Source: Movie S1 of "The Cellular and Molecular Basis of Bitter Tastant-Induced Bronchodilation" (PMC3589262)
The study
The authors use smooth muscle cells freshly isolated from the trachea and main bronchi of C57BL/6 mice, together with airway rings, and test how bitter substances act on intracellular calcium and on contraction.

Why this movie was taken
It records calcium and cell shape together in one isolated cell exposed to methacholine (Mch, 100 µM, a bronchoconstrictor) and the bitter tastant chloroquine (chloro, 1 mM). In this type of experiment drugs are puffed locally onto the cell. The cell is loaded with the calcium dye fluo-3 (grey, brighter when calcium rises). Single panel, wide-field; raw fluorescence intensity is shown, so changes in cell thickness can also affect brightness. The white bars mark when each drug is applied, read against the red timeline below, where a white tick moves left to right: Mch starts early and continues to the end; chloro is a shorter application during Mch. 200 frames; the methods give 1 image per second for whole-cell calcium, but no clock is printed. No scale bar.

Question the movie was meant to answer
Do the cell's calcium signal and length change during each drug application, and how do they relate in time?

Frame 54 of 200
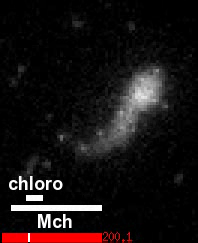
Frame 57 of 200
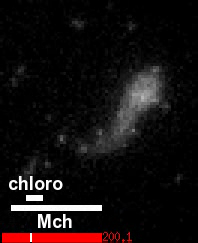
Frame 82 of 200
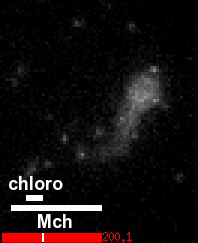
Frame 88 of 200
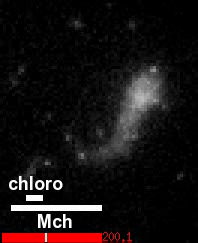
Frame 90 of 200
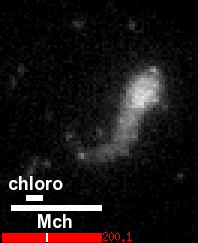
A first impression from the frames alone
Calcium recovers after chloroquine but the tip is hardly drawn in again: length and calcium part company. Seen: during the first methacholine response the tip granule travels a long way toward the body. Under chloroquine it moves back out by a small part of that distance. After chloroquine ends, fluo-3 in the body returns to near-saturation for about 110 s. Even so, the tip granule stays within a pixel or two of its chloroquine-relaxed position to frame 200, and only the bend visibly draws in. At frame 57 the cell had lower fluo-3 yet lay closer to the body than at frame 200. Known: force depends on calcium and on calcium sensitivity (myosin phosphatase, Rho kinase). Inference: chloroquine may leave reduced calcium sensitivity or altered crossbridge state that outlasts its calcium effect. Alternatively, the first clipped calcium peak may be needed to start strong shortening. New tip adhesion, or thickness and clipping hiding a lower calcium level, could also explain it.

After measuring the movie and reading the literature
Calcium returns after chloroquine, but re-shortening is small
In this one airway muscle cell the calcium signal recovers most of the way after chloroquine is removed, but the cell shortens again only slightly; the paper already plots this, and the sudden jumps of an outer granule at both ends of the chloroquine puff may be fluid flow rather than muscle.

The cause cannot be tested here: there is one cell, one dye wavelength, no repeat methacholine without chloroquine and no vehicle puff.

Methacholine draws the process of this airway muscle cell strongly toward the body. Over 24 tracing settings the path to the inner granule, the tip at rest, shortens by 52 px. Chloroquine brings calcium almost to rest, yet the path regains only 8.4 px. Afterwards the unsaturated mid-shaft signal recovers 77-83% of its earlier rise, slowly and without the first, clipped peak. The first reader is right that the tip is not drawn in as before. But re-shortening is not absent, as a first tracing suggested: at frames 116-135 the path is 3.2 px shorter than under chloroquine in 24 of 24 tracings, and 1.5 px shorter late. That is 38%, then 18%, of the small re-lengthening. 'Near-saturation' and 'part company' both overstate it.

The tip carries two granules. The outer one steps 11.5 px between frames 51 and 52 and 7 px back between frames 81 and 82, the largest steps in its record. The first precedes the calcium fall by one frame, the second the calcium rise by four. Drugs were given by picospritzer, so a passive push by the stream is plausible, about 55%. Against it, only 2 of 9 other spots step at each edge, in partly different directions, no comparable set of steps marks the start of methacholine, and the granule does not return fully.

The paper plots this cell: Fig 2A gives about 103, 69, 90 and 81 um beside recovering calcium, and Fig 2B gives partial re-shortening on average. The published midlines end at or near the outer granule, so its steps fall within the plotted length. Yet the published fraction re-shortened, 43%, is close to mine for the inner path, and its time course is gradual, so this qualifies one trace at most. It does not touch the ring data or the averages.

A weaker second calcium drive on a still largely shortened cell is my preferred account, at 45%. Against it, Fig 2B shows length falling clearly for a small calcium rise, and here fluorescence is only modestly below the first plateau. Lasting loss of calcium sensitivity is not excluded but gets 7%: chloroquine did not lower tension at clamped calcium, a KCl-treated cell shortened again, and ring contraction returned on washout in PMC4081631. The finding is in print; little is left as new.

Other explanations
1. Calcium sensitivity or crossbridge state depressed beyond the calcium effect: about 7%. FOR: small re-shortening at 77-83% calcium recovery (1 of 1 cell). AGAINST: 24 of 24 tracings do show some re-shortening at f116-135; permeabilised rings at 3 uM calcium, 7 experiments, tension not lowered, though this tests the drug's presence, not its after-effect; the KCl cell in Fig 4C shortens again, roughly 72 to 60 um against 53-54 before chloroquine (read off axis); PMC4081631 reports reversal on washout in rings.
2. The high initial calcium peak is itself required (hysteresis): about 20%. FOR: most shortening occurs at f24-33 under the clipped peak. AGAINST: untested; the repeat-Mch data in S3C are calcium only, in zero calcium, and S4B(i) rings are 1 uM and force only.
3. Mechanical change, adhesion or detachment at the tip: about 18%. FOR: inner granule late SD 0.1-0.2 px; granules separate in one frame and never rejoin. AGAINST: bend and path still move about 3 px; no adhesion visible.
4. Thickness, clipping or dye hide a low second calcium level: about 10%. FOR: single wavelength, clipped body, rising background. AGAINST: mid-shaft recovery with almost unchanged shape.

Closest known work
PMC3589262 (source, opened in passages, all data figures): same cell and same partial re-shortening, Fig 2A/2B. Left as new: only that the two tip granules behave differently and the outer one steps before calcium changes, in one cell.
PMC4081631 (opened, passages): nearest other paper; chloroquine lowers ACh-induced calcium and shortening in 16 single mouse cells under nifedipine; ring contraction returns on washout. Single-cell re-shortening after washout not in the passages read.
PMC4378962 (opened, passages): chloro-induced force changes reproducible after washout and 40 min rest; other preparation and timescale.
PMC3589336 (opened): synopsis, nothing on this.
PMC1459146 (not opened): calcium-oscillation control of airway contraction, a lead only.
Three searches on incomplete re-shortening, hysteresis and puff artefact found no close match (26 cover four queries).

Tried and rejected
'Almost no re-shortening' (my first draft, one tracing): withdrawn after 24 tracing settings. Whole-field drift: rejected, most spots hold still. Repeated frames: none. One tip granule: rejected. Linking strand: no distinct ridge between granules, so whether the outer granule belongs to the cell is open. General flow seen by all debris: not supported, 2 of 9 spots at each edge. Centroids of the (46,164) and (100,132) boxes in a check are contaminated and not used.

